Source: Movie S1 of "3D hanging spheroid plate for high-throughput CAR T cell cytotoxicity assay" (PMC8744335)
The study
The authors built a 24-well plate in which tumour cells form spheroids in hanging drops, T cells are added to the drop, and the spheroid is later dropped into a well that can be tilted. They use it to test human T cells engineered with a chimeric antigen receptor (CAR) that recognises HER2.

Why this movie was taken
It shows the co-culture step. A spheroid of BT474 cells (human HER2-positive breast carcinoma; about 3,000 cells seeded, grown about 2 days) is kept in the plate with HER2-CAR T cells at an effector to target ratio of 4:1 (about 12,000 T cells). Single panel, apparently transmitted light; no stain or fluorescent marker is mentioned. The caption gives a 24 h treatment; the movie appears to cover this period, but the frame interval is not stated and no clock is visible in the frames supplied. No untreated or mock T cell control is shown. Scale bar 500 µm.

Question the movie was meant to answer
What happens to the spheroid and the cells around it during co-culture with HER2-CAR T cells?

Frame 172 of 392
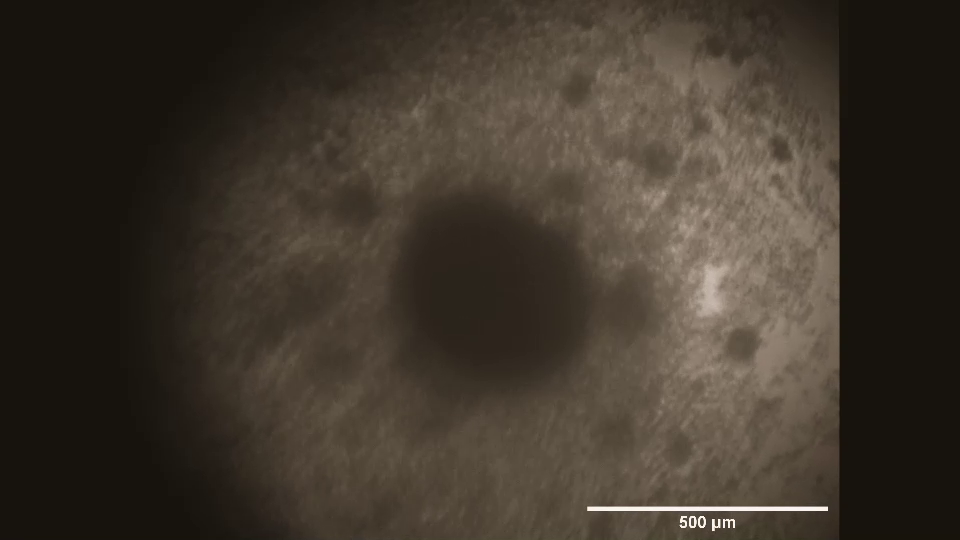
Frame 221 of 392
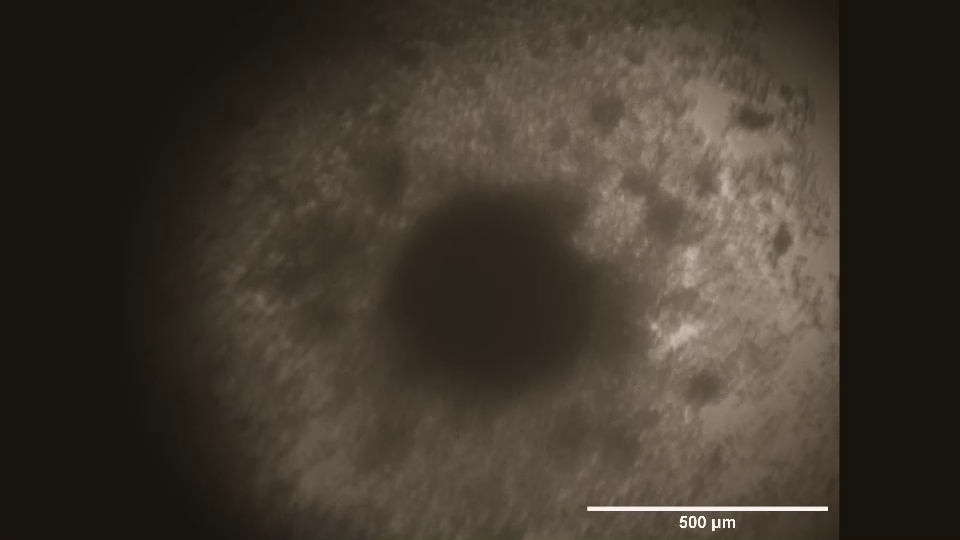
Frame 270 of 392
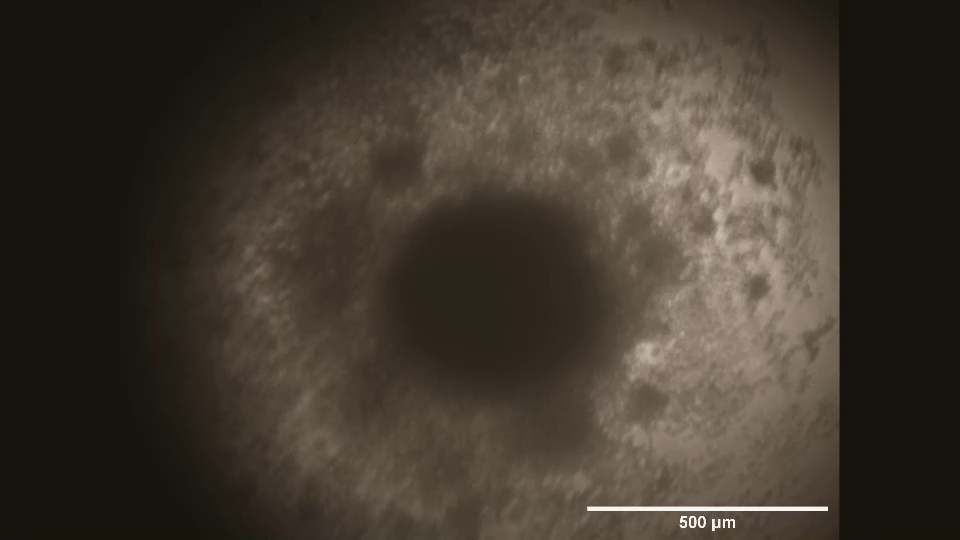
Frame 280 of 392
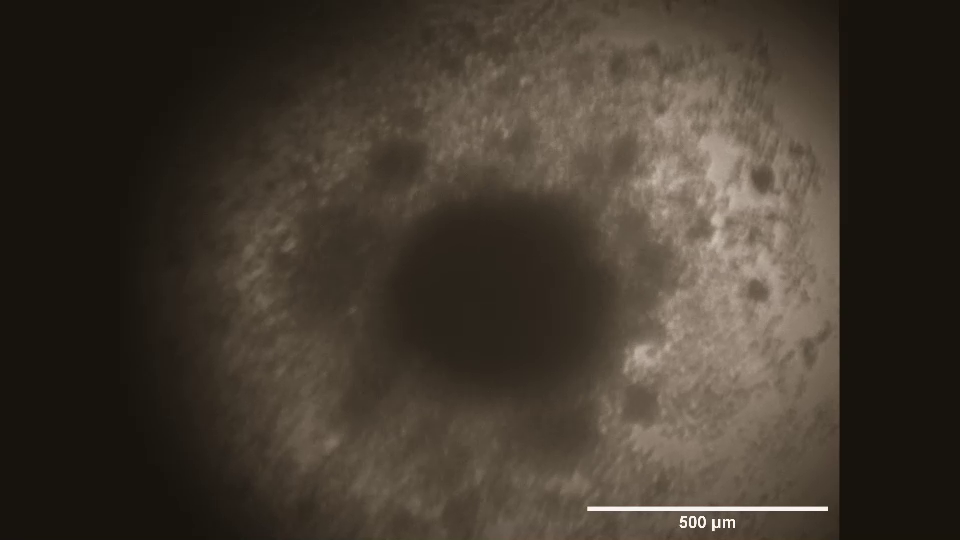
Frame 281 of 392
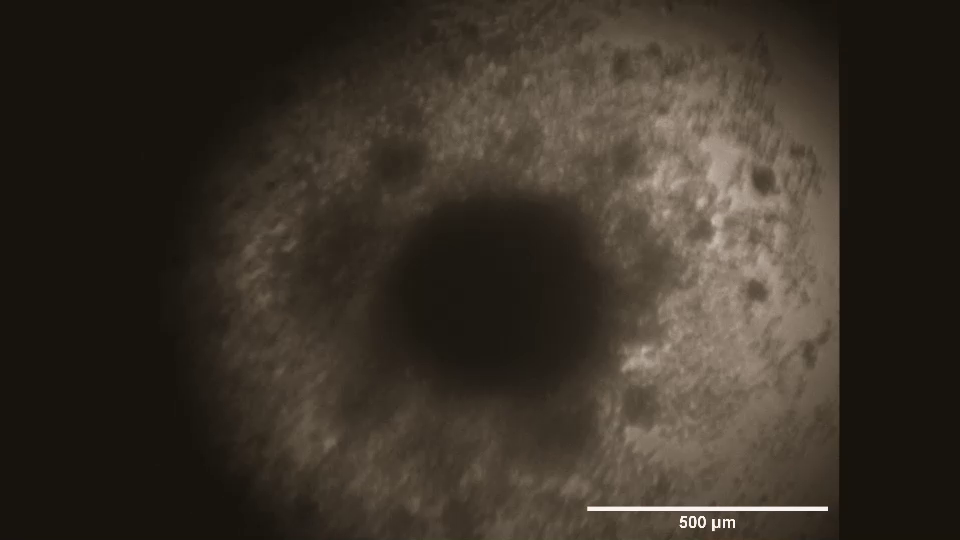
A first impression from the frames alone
The final cuff is too large to be a thick T cell shell and is probably a shallow skirt on the drop floor. Seen: the opaque core broadens from about 380 to very roughly 450-480 µm, and cuff plus tumour reach about 750 µm. Inference, assuming T cells 8-10 µm wide: 12,000 cells occupy only about 3-6 nL, whereas a spherical shell from 380 to 460 µm would need about 22 nL. A skirt a few cells deep out to 750 µm fits the cell number much better. T cells would then touch mainly the tumour's underside and lower rim. The core's broadening would need defocus, overlap, or tumour flattening or swelling in addition. This matters because projected size is a natural killing readout and the contact area may be small.

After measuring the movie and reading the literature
Tumour and fringe widen; true shape stays unresolved
In one movie of engineered T cells attacking a tumour ball in a hanging drop, the dark shadow widens and gains a ragged fringe that the T cells alone could not build as a thick shell, but the pictures cannot tell a thin skirt of T cells from a heap that includes killed tumour cells.

What this movie cannot show comes first: there is no side view, no label for cell type and no mock T cell movie in the drop, so height, composition and contact area are untested. It is one spheroid.

The widening is real. At matched brightness levels the dark core grows from about 291 to 417 µm and core plus cuff from about 373 to 700 µm. By frame 391 the 10% contour lies beyond the original outline in 24 of 24 directions, 14 of them by more than 20 µm; at the stricter 5% level only 1 of 24 does. Exposure steps add a little, 12-18 µm at frame 280, and no direction had exceeded 20 µm before that step. Blur alone gives at most 359 µm at the 25% level, against 548 seen.

The first reader's arithmetic holds. Twelve thousand T cells of 8-10 µm occupy 3-6 nL, while a 380-460 µm shell needs 22 nL. A thick shell made of T cells alone round an intact tumour is unlikely.

The step to a shallow T cell skirt is possible but unproved. A disc of unchanged size with a skirt passing about 15% of light and 40 µm blur fits the final contours within 19 µm. A larger core with a 25% skirt fits better, 8 µm, but the model misfits frame 1 by about 20 µm, so this does not decide. I therefore withdraw my earlier argument that opaque material must lie outside the old outline.

Two things weaken a T-cell-only skirt. The budget leaves out killed tumour cells: in other spheroids the paper's stains show dead cells throughout the ragged margin, and washed areas imply, for spheres, about 13.5 of 15.8 nL lost. And the same budget applied to the tumour gives cells 24-26 µm wide, so counts, roundness or scale are uncertain about two-fold. My leading account, at about 45%, is a mixed, loosely held heap; the skirt stays at about 30%. The cuff's abrupt rearrangement shows that it is loose or that the drop was disturbed, and fits both.

The paper already says that loosely attached cells inflate apparent size and hide killing, and built its tilting plate for that reason. Mock T cells in agarose wells do not enlarge the spheroid. The supplement's images could not be opened. The nearest other paper reports bottom-view widening from 300 to 450 µm with side-view collapse under CAR T attack. What remains new is a modest limit on shell volume and an untested geometry, which a side mirror and two labels would settle.

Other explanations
1. Shallow T cell skirt on the drop floor, tumour otherwise unchanged (first reader), about 30%. For: the arithmetic reproduces (3.2-6.3 nL of 8-10 µm cells against 22.2 nL for the shell); packed 8-12 µm cells give a 15-51 µm layer over 370-750 µm; blur plus a skirt passing about 15% of light reproduces the contours. Against: the budget omits tumour cells; the skirt's transmission could not be calibrated; the floor is a curved meniscus (48-73 µm sag at 375 µm radius for an assumed 1-1.5 mm curvature). Underside-only contact is untested.
2. Tumour swelling or flattening, about 12%. For: fits slightly prefer a larger core; the paper suggests swelling. Against: no height or volume.
3. Thick T cell shell round an intact tumour, about 5%. Against: 12 µm cells, loosely packed, reach only about 436 µm on a 370 µm core with nothing left for the cuff.
4. Defocus or exposure alone, under 5%. Against: blur of the frame-1 disc gives at most 359 µm at the 25% level, 548 seen.
5. Other mixtures, the rest.
Weakness of any budget: 3,000 BT474 cells in a 340-370 µm sphere would be 24-26 µm wide each, so counts, roundness or scale may be off about two-fold.

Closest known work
Nearest opened: PMC12839577 (passages; its Fig. 4D not viewed). B7-H3 CAR T on DU 145 spheroids in agarose microwells: bottom view widens from 300 to 450 µm with dispersed cells around, side view shows architectural collapse, antigen-negative MC38 stays intact. Differs in tumour, agarose floor and 9-day course. Left as new here: only the volume limit on a T-cell-only shell in a hanging drop, and the untested skirt geometry.
PMC8744335 (opened): same assay; reports enlargement by loosely bound cells and its removal; no side view.
PMC4422268 (opened, passages): most NK cells stay in peripheral proliferation cones, few infiltrate; the washed-off periphery also contains tumour cells.
PMC10982377 (opened, passages): HER2-directed CAR T cells penetrate spheroids; no cuff geometry in those passages.
PMC5951939, PMC12520373 (opened, passages): area or fluorescence killing readouts; no skirt in those passages.
PMC11820107 (search hit, not opened): mirror device for side viewing, the test needed.

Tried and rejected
Withdrawn: my earlier claim that the widening needs nearly opaque material outside the old outline. A wider test showed that blur plus a 15% skirt reproduces it, and only 1 of 24 sectors passes at the 5% level.
Rejected: absolute thickness from light transmission (clipping, shifting black level, vignetting). Counting T cells (about 2,000 peaks per mm², blur-limited; isolated dots 9-10 µm, fitting the assumed size). Matching Movie S2 to this spheroid (no proof). Radii of a check between frames, since their centres moved; a check replaces them.

